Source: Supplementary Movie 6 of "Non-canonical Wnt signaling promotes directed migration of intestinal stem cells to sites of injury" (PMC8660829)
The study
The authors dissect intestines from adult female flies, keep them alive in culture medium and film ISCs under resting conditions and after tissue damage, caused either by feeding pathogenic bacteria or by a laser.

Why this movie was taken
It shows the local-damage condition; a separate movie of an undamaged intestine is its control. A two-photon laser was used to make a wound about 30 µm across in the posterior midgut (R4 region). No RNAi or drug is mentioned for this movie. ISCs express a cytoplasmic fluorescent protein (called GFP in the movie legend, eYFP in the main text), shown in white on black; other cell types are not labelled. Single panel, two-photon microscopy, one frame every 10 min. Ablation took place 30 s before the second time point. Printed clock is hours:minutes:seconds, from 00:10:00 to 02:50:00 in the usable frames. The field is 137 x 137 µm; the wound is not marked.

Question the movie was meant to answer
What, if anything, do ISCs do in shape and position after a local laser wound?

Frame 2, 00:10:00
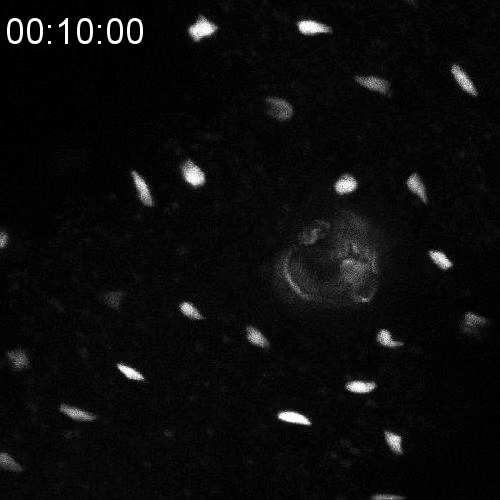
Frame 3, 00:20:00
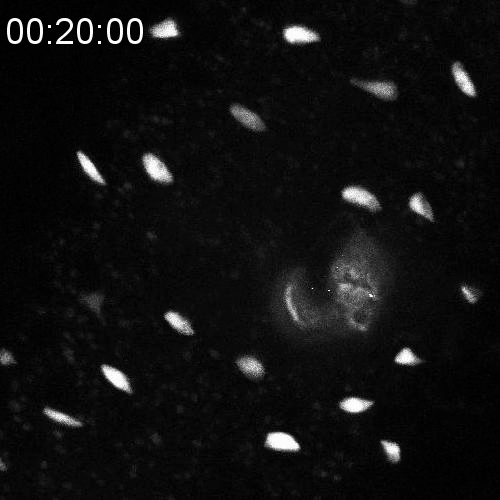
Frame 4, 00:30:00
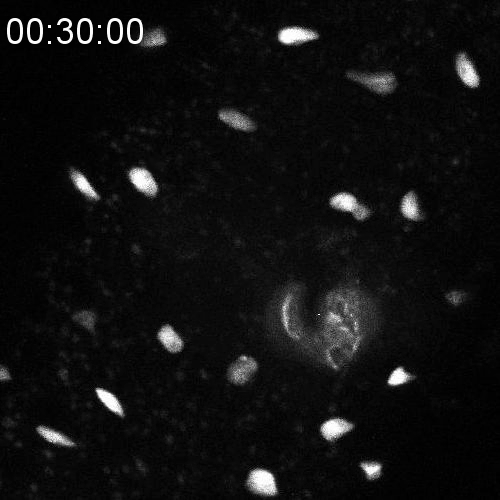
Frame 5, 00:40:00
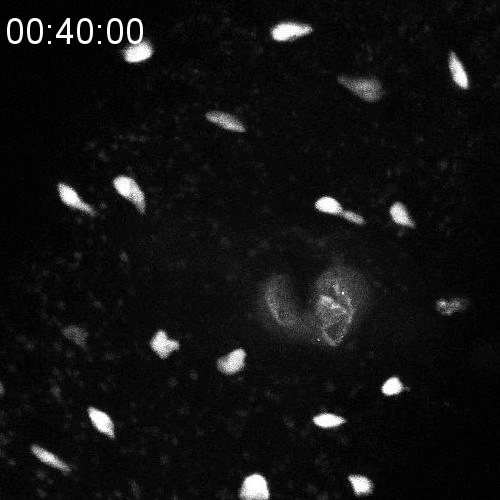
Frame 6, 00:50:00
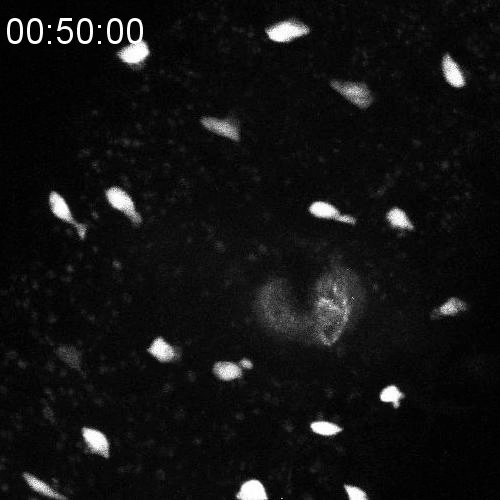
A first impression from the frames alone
The ISCs displaced most just after wounding are those that later become most protrusive. Seen: between 00:10 and 00:20 the two far-left, upper-left and upper-middle ISCs shift about 8-14 µm, while upper-right ISCs shift about 0-4 µm and most others about 4-8 µm. The spacing of the far-left pair grows by roughly a quarter, whereas two ISCs above the wound come closer together. The four most displaced cells later build the longest-lived necked processes; one above the wound protrudes only briefly. Established: midgut precursor cells can sense mechanical stretch through Piezo. Inference: local stretch, rather than distance from the wound, could decide which ISCs remain protrusive. This would explain strong responses far from the damage.

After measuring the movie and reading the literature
Wounded gut springs back; stretch link not supported
In one wounded fly gut, the four stem cells that grow the longest processes did move far between 10 and 20 minutes, but that movement reverses how they were pulled at wounding (plus overall drift), and the gut around them ends up about as stretched as before the wound.

The tests that would settle this cannot be run here: no second unperturbed wounded gut, no relaxed muscle, no Piezo loss. What follows is one gut, 20 tracked cells, 17 scored for shape.

The first reader proposed that stem cells displaced most just after a laser wound become the most protrusive, through local stretch. The raw observation is partly right. Between 00:10 and 00:20 G moves 15 µm and E, F, A about 10 µm, while C and D move 0.3-2.6 µm. Those four build the lasting processes (solidity 0.76-0.84; the other 13, 0.93-0.96). But J, on the right, moves 12 µm and makes none, and across 17 cells the correlation is weak (rho 0.32, p 0.21).

Frame 1, before the wound, changes the meaning. The tissue contracts and shears at wounding (area factor 0.89) and re-expands by 00:20 (1.20). With common drift removed, 9 of the 10 cells moving over 5 µm reverse their earlier movement, including all four protrusive cells. Raw, it is 8 of 12, and over all cells only 10 of 20, so rebound describes the large movers and not the whole field; return is also incomplete. The far-left pair goes 19.8, 14.5, 18.4 µm and never exceeds its start. Measured from the intact gut the four moved no more than the rest (7.7 vs 7.2 µm, p 0.87).

Strain in the proposed interval does not predict protrusion (rho 0.02, at most 0.41, never significant). Net strain has the opposite sign (rho -0.72) but weakens when position is controlled. Left-right position is as good a predictor (-0.70), and displacement falls to 0.12 when it is controlled. Against my reading, only 1 of 299 contiguous sets of four moves as far, and raw movement from 00:10 to 00:40 gives rho 0.42, p 0.09.

Other movies cannot replicate it. The undamaged gut shows little deformation. Dsh and Otk guts shift 10-12 µm with few protrusions, so movement is not sufficient when the pathway is reduced; stretch upstream is not excluded. Re-expansion is clear in only one of three measurable wounded comparison movies.

The figures opened (1, 2, 4; Supplementary 1, 2, 4) plot no early displacement or strain; Fig. 1C omits the pre-wound frame and marks protrusions on cells that hardly moved, such as C. The nearest paper opened besides the source, on Piezo in RasV12 midgut cells, measures no wound stretch in the passages read.

I conclude that four neighbouring cells do share large movement and long processes, but stretch as the cause is not supported. Why the lasting processes lie upper-left is unexplained.

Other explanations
1. Local stretch sets who protrudes (first reader): about 7%. For: G has the second highest f2-f3 area strain (0.37); E 0.29; maximum principal strain AEFG 0.26 vs 0.17, p 0.10. Against: the highest, J (0.40), does not protrude; H, most stretched net (0.31), protrudes briefly; rho 0.02; net strain negative.

2. Compression at wounding, or absence of net stretch, favours lasting processes: about 8%. For: f1-f2 area strain is negative in 4 of 4 AEFG (-0.12 to -0.35); rho -0.17 to -0.71 in all settings; net f1-f5 rho -0.72. Against: 7 of the 13 other cells are compressed by at least 0.12 too (B, C, D, J, K, M, N), M by 0.26; with x controlled f1-f2 rho is +0.05 to -0.55.

3. Scan or focus artefact produces the f1-f3 deformation: about 15%. For: frame 2 follows ablation by only 30 s; mean cell area jumps 460 to 789 px at f3; the affine fit is poor. Against: coherent pattern on both sides of the wound and 9 of 10 reversals. It would further weaken the stretch idea.

4. Distance from the wound within the field: not supported (rho 0.34, p 0.18). The paper's contrast is <75 vs 150-250 µm, beyond this 137 µm field.

5. Brightness decides which processes are seen: partial. A relative threshold still singles out 4 of 4.

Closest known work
Nearest opened: PMC8660829, the source: same gut and protrusions, explained by EE Mmp1/Otk and non-canonical Wnt; no deformation analysis seen.

PMC7366633 (passages opened): Piezo needed for dissemination of RasV12 cells in fly midgut, with invasive protrusions; same organ and mechanosensor, but transformed cells and no wound or measured stretch in the passages read.

PMC9616804 (passages opened): Piezo slows closure of fly embryonic wounds; different tissue, no stem-cell protrusions in passages read.

PMC6101000 (He et al. 2018, Piezo in midgut precursors): not in the open collection; title only, from a reference list in a check.

Abstract openings only: PMC10366990 (recoil after laser cutting as a standard readout of tension), PMC6138423 (visceral muscle contraction after bacterial ingestion), PMC6414652 (cell-made matrix stretch and recoil in culture).

Left as new: only a descriptive contraction and re-expansion in one gut. The proposed stretch-protrusion link is not established, so nothing is claimed as a new rule.

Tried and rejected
- 00:10 as baseline: rejected, since frame 1 shows 00:10 is the contracted state.
- Claiming that every cell rebounds: rejected; 10 of 20 raw, 13 of 20 drift-removed.
- Median-subtracted displacement f2-f3: rho 0.13.
- Displacement f2-f5 raw: rho 0.42, p 0.09 (AEFG vs rest p 0.010; 0.58 with the higher threshold), which favours the first reader; it becomes 0.09 with drift removed, 0.42 with the higher threshold.
- Strain with 4, 5, 6, 8 neighbours, dropping L, or J, L, S, T: no positive f2-f3 relation reaches significance.
- Automatic affine matching of main f1-f2: failed (8 of 19 cells; it gave area 1.18, opposite to the hand matches) and only 9-11 cells for f2-f3 and f1-f3, so hand matches were used; movie 23 f1-f2 also unreliable.
- Process-length metric: flickers for cell A, whose process is as wide as its body, so solidity and tiles were used beside it; A's late length is only 1.3 µm.
- A guessed id for He 2018 opened an unrelated paper.
- Not run: seconds-scale strain, muscle relaxation, Piezo loss, second unperturbed wounded gut.

